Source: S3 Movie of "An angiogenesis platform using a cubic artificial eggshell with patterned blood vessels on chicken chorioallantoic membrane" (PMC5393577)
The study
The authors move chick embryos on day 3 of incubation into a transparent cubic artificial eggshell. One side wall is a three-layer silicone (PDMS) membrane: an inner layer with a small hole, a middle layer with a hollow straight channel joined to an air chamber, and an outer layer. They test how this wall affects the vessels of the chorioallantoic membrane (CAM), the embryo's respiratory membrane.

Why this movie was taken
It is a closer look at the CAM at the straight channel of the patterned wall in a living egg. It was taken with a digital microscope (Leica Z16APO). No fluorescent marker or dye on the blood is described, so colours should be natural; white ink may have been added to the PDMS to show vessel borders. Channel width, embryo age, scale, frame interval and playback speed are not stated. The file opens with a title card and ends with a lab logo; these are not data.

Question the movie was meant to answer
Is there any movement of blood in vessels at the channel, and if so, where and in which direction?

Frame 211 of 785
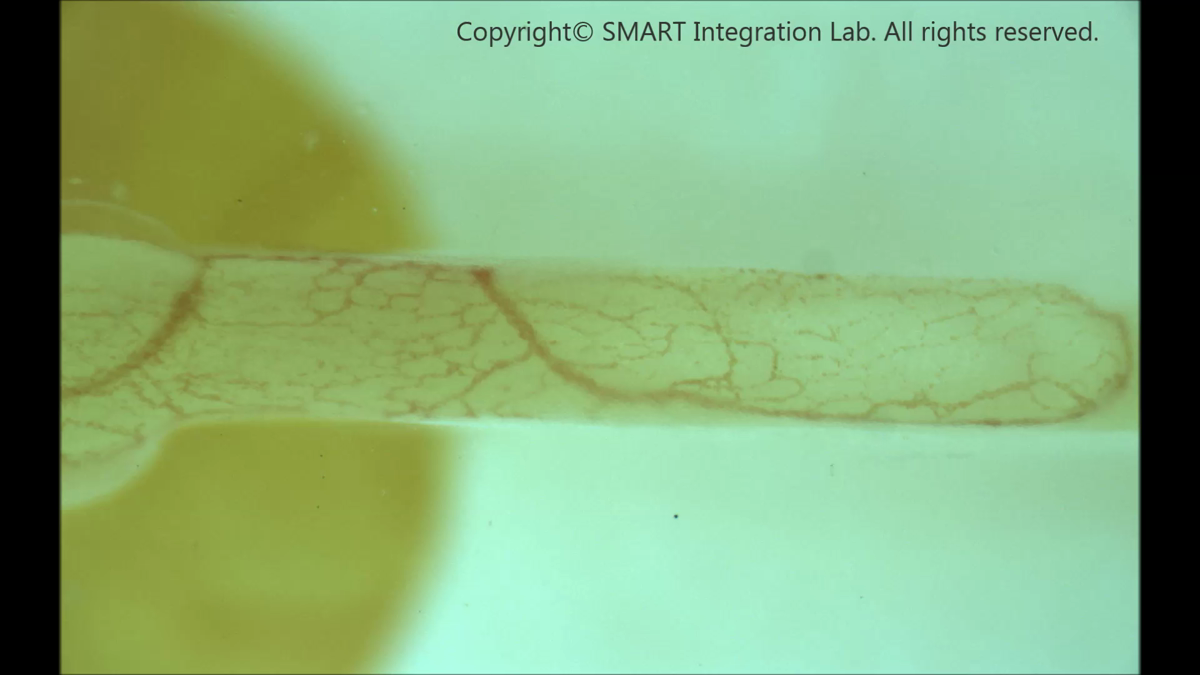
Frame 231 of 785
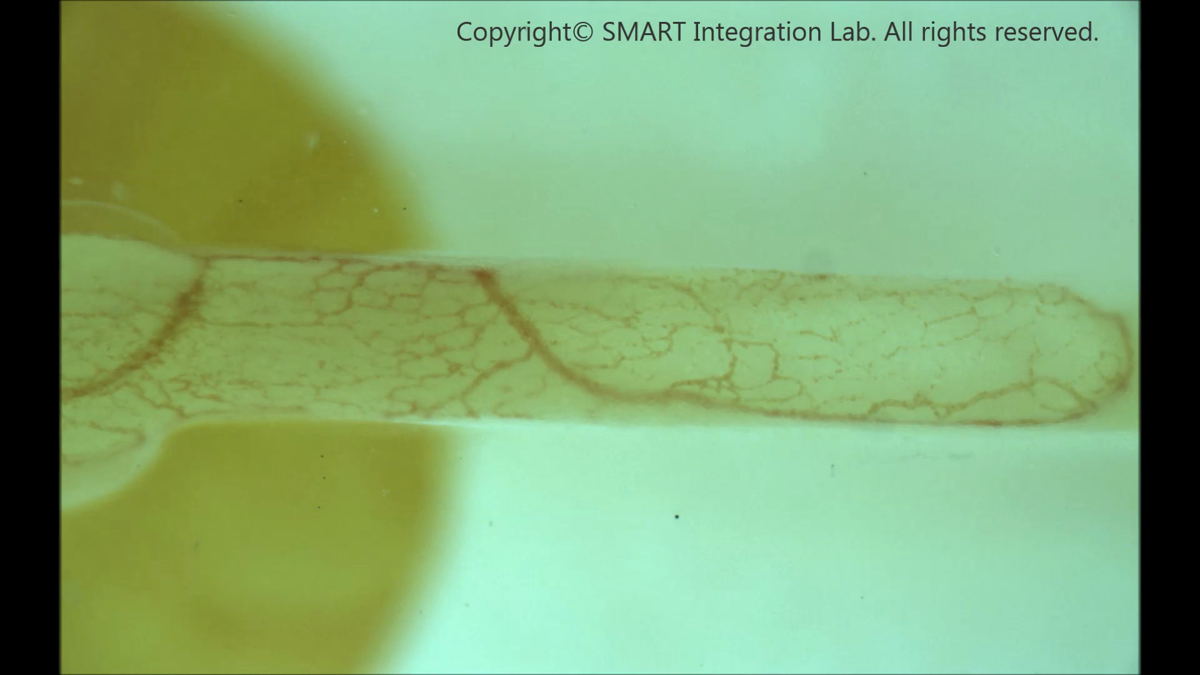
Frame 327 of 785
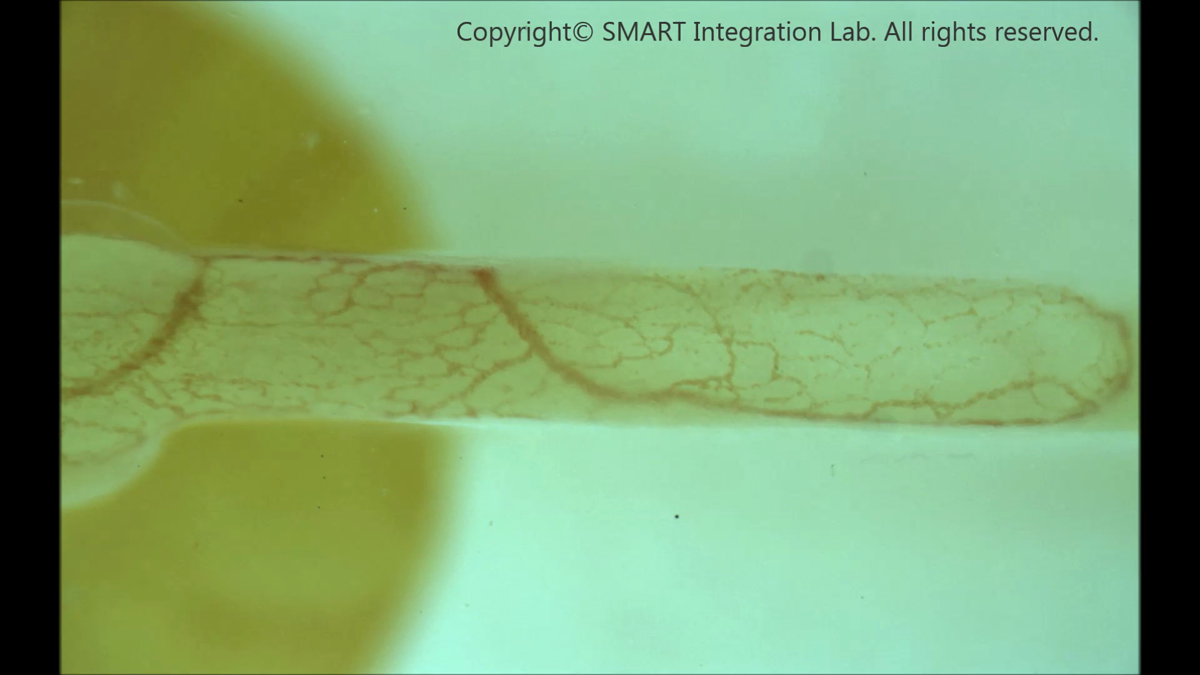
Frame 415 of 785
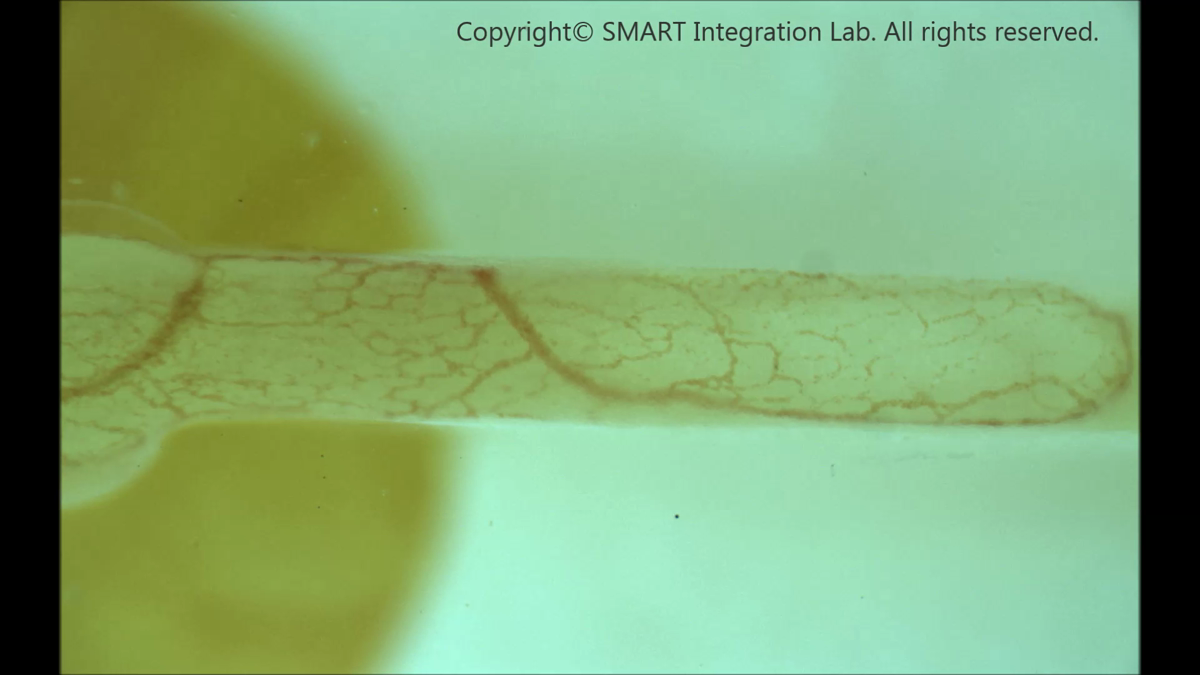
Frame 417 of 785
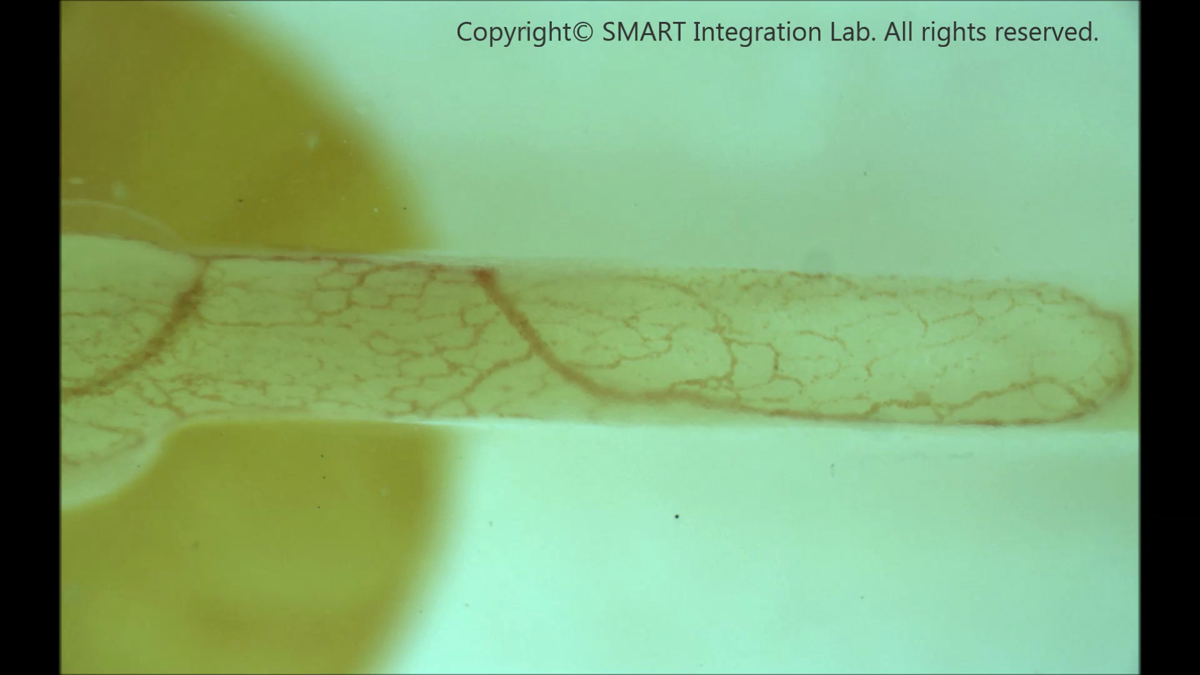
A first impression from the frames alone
The two trunks may be one continuous draining vessel that zigzags between the walls, not a vein and an arteriole. Seen: the slanting trunk carries blood to one side wall. A thin dark line follows that wall toward the opening, and the second trunk starts from the same wall and carries texture on toward the opening. The calibre estimates in the notes rise downstream, from about 45 to 70 µm, as in a collecting vein, and fine vessels between the trunks drain partly to each. Inference: blood leaving the front could run along one wall, cross, run edge-on along the other wall, then leave by the second trunk. This avoids an arteriole whose visible flow leaves the channel. It challenges the earlier arteriole reading and would leave the bed with no identified supply. Against it, fine vessels appear to leave the second trunk, one leading toward the slanting trunk, and the dark line could be only the wall edge.

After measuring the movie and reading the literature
Wall vessel flows opposite to proposed zigzag drain
In one chick membrane grown into a narrow silicone channel, the thin wall vessel proposed to join two larger vessels into one zigzag drain carried blood the opposite way wherever its direction could be read, which was 7 of 10 stretches, although a hidden deeper link could not be tested.

What cannot be settled comes first. The idea needs blood followed from the slanting trunk, round the wall, into the second trunk. This movie cannot do that: texture matching works inside the slanting trunk for only about 30 px, the gap exceeds 200 px, and the stretch beside the trunk's dark end shows no readable flow. A vessel behind the visible face would be missed.

What can be tested is the visible link, and it goes against the idea. The dark line along the wall is a perfused vessel, at least in pieces. I divided it into 10 separate windows. In 7, blood moves away from the opening, toward the slanting trunk's end, at 0.5-2.5 px per frame (p=0.005-0.015), the same way in both halves of the clip. None shows significant flow toward the opening. Three are unresolved, two of them leaning weakly the proposed way. The same test read the slanting trunk correctly in 5 of 5 windows and gave nothing in 4 background patches. By the proposer's criterion, opposite flow in the wall line counts against this route.

The rest of the description is partly right. The slanting trunk does carry blood from the front to the wall, and the second trunk's texture does move toward the opening in 7 of 7 overlapping windows, although almost no motion is visible in its part nearest the wall. Fine vessels drain partly to each. The calibre rise is irregular.

The bed also has visible inflow. One fast vessel enters at the upper wall near x=640, and another starts at the second trunk's projected position and runs toward the front. They move at 7-10.5 px per frame, against 1-3.5 nearby. That these two are arterioles is inferred.

The second trunk's identity stays open. Lower vessels converge on it, as on a vein; one fast vessel leaves at its position, as from an artery, or from something deeper crossing behind. A pulsatility difference looked promising but failed a second timing reference.

The paper reports only that blood cells flow from the channel into the egg. Its device drawing gives a 0.5 mm middle layer, and its sections show folded tissue with several vessels, so a hidden run is possible; I give it about 20%. Alternating supply and drainage is ordinary CAM anatomy. S1 and S2 cannot resolve flow, so all of this concerns one embryo. Full-depth imaging with an intravascular tracer would decide it.

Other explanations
1. One draining vessel through a hidden deep wall path (20%). For: geometry and both trunk directions fit. Against: the visible line runs the wrong way. Delay matching gave only scattered lags (r 0.25-0.41 against 95% nulls of 0.29-0.40; 4 of 9 sites at or just above the null), and its control fails at this distance, so it counts neither way.

2. Two separate collecting vessels, trunk 2 draining other tissue (about 40%). For: outward flow, converging lower vessels, faster core at similar or larger width. Against: fast R325 leaves at its position.

3. Trunk 2 is an arteriole turning back from the deep face (about 20%). For: R325 diverges there; heartbeat-rate speed change 0.30 in trunk 2 vs 0.01 in the slant. Against: not significant with the second timing reference (5 of 5 trunk 2 cases p 0.57 or more), and noise-added slant data reached 0.33, p=0.06. Not usable as evidence.

4. Unresolved mixture, for example overlapping vessels (about 20%).

R325 may come from a deep arteriole crossing behind trunk 2; that fits 1, 2 or 4. The loop seems to cross into L315 (lag 12, r 0.46, 99% null 0.44), weak and beyond the validated distance.

5. Wall line is only an edge: rejected in 7 of 10 windows.
6. Aliasing: unlikely for the wall line, whose streaks are slow and continuous; less certain for R325 and trunk 2.

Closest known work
Nearest: PMC5393577 (opened), the same movie. It reports outward flow only. Left as new here: the opposite flow in the wall line and two fast inflowing vessels, in one embryo; this corrects a reading rather than making a discovery.
PMC6303259 (opened, passages): CAM arteries and veins interlace with capillaries between them. Same supply/drain logic; flat CAM, no channel.
PMC4359160 (opened, passages): predecessor cubic eggshell with flow on a flat wall (its S4 Movie); no narrow channel.
PMC8440514 (opened, passages): a main vein can pulse more than an arterial branch at day 10, so pulsatility alone would not type trunk 2.
PMC4696805 (opened, passages): pulsation of CAM artery geometry; no channel.
PMC8669669 (abstract only): preferential flow paths emerging from a capillary mesh.

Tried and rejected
Delay matching from slant to trunk 2: rejected because the slant-only control holds to about 30 px only.
Heartbeat pulsatility to type the trunks: frame-rate conversion dominates (0.47 cycles per kept frame), and the corrected result depends on the timing reference.
Flux comparison: too rough, because focus differs.
First wall trace jumped to a neighbouring vessel; replaced by a ridge trace. Earlier overlapping wall windows replaced by 10 separate ones. A check returned no output and was rerun as 41.
Brightness flicker at about frames 319-397: high-pass filtered; both clip halves agree for the wall line.

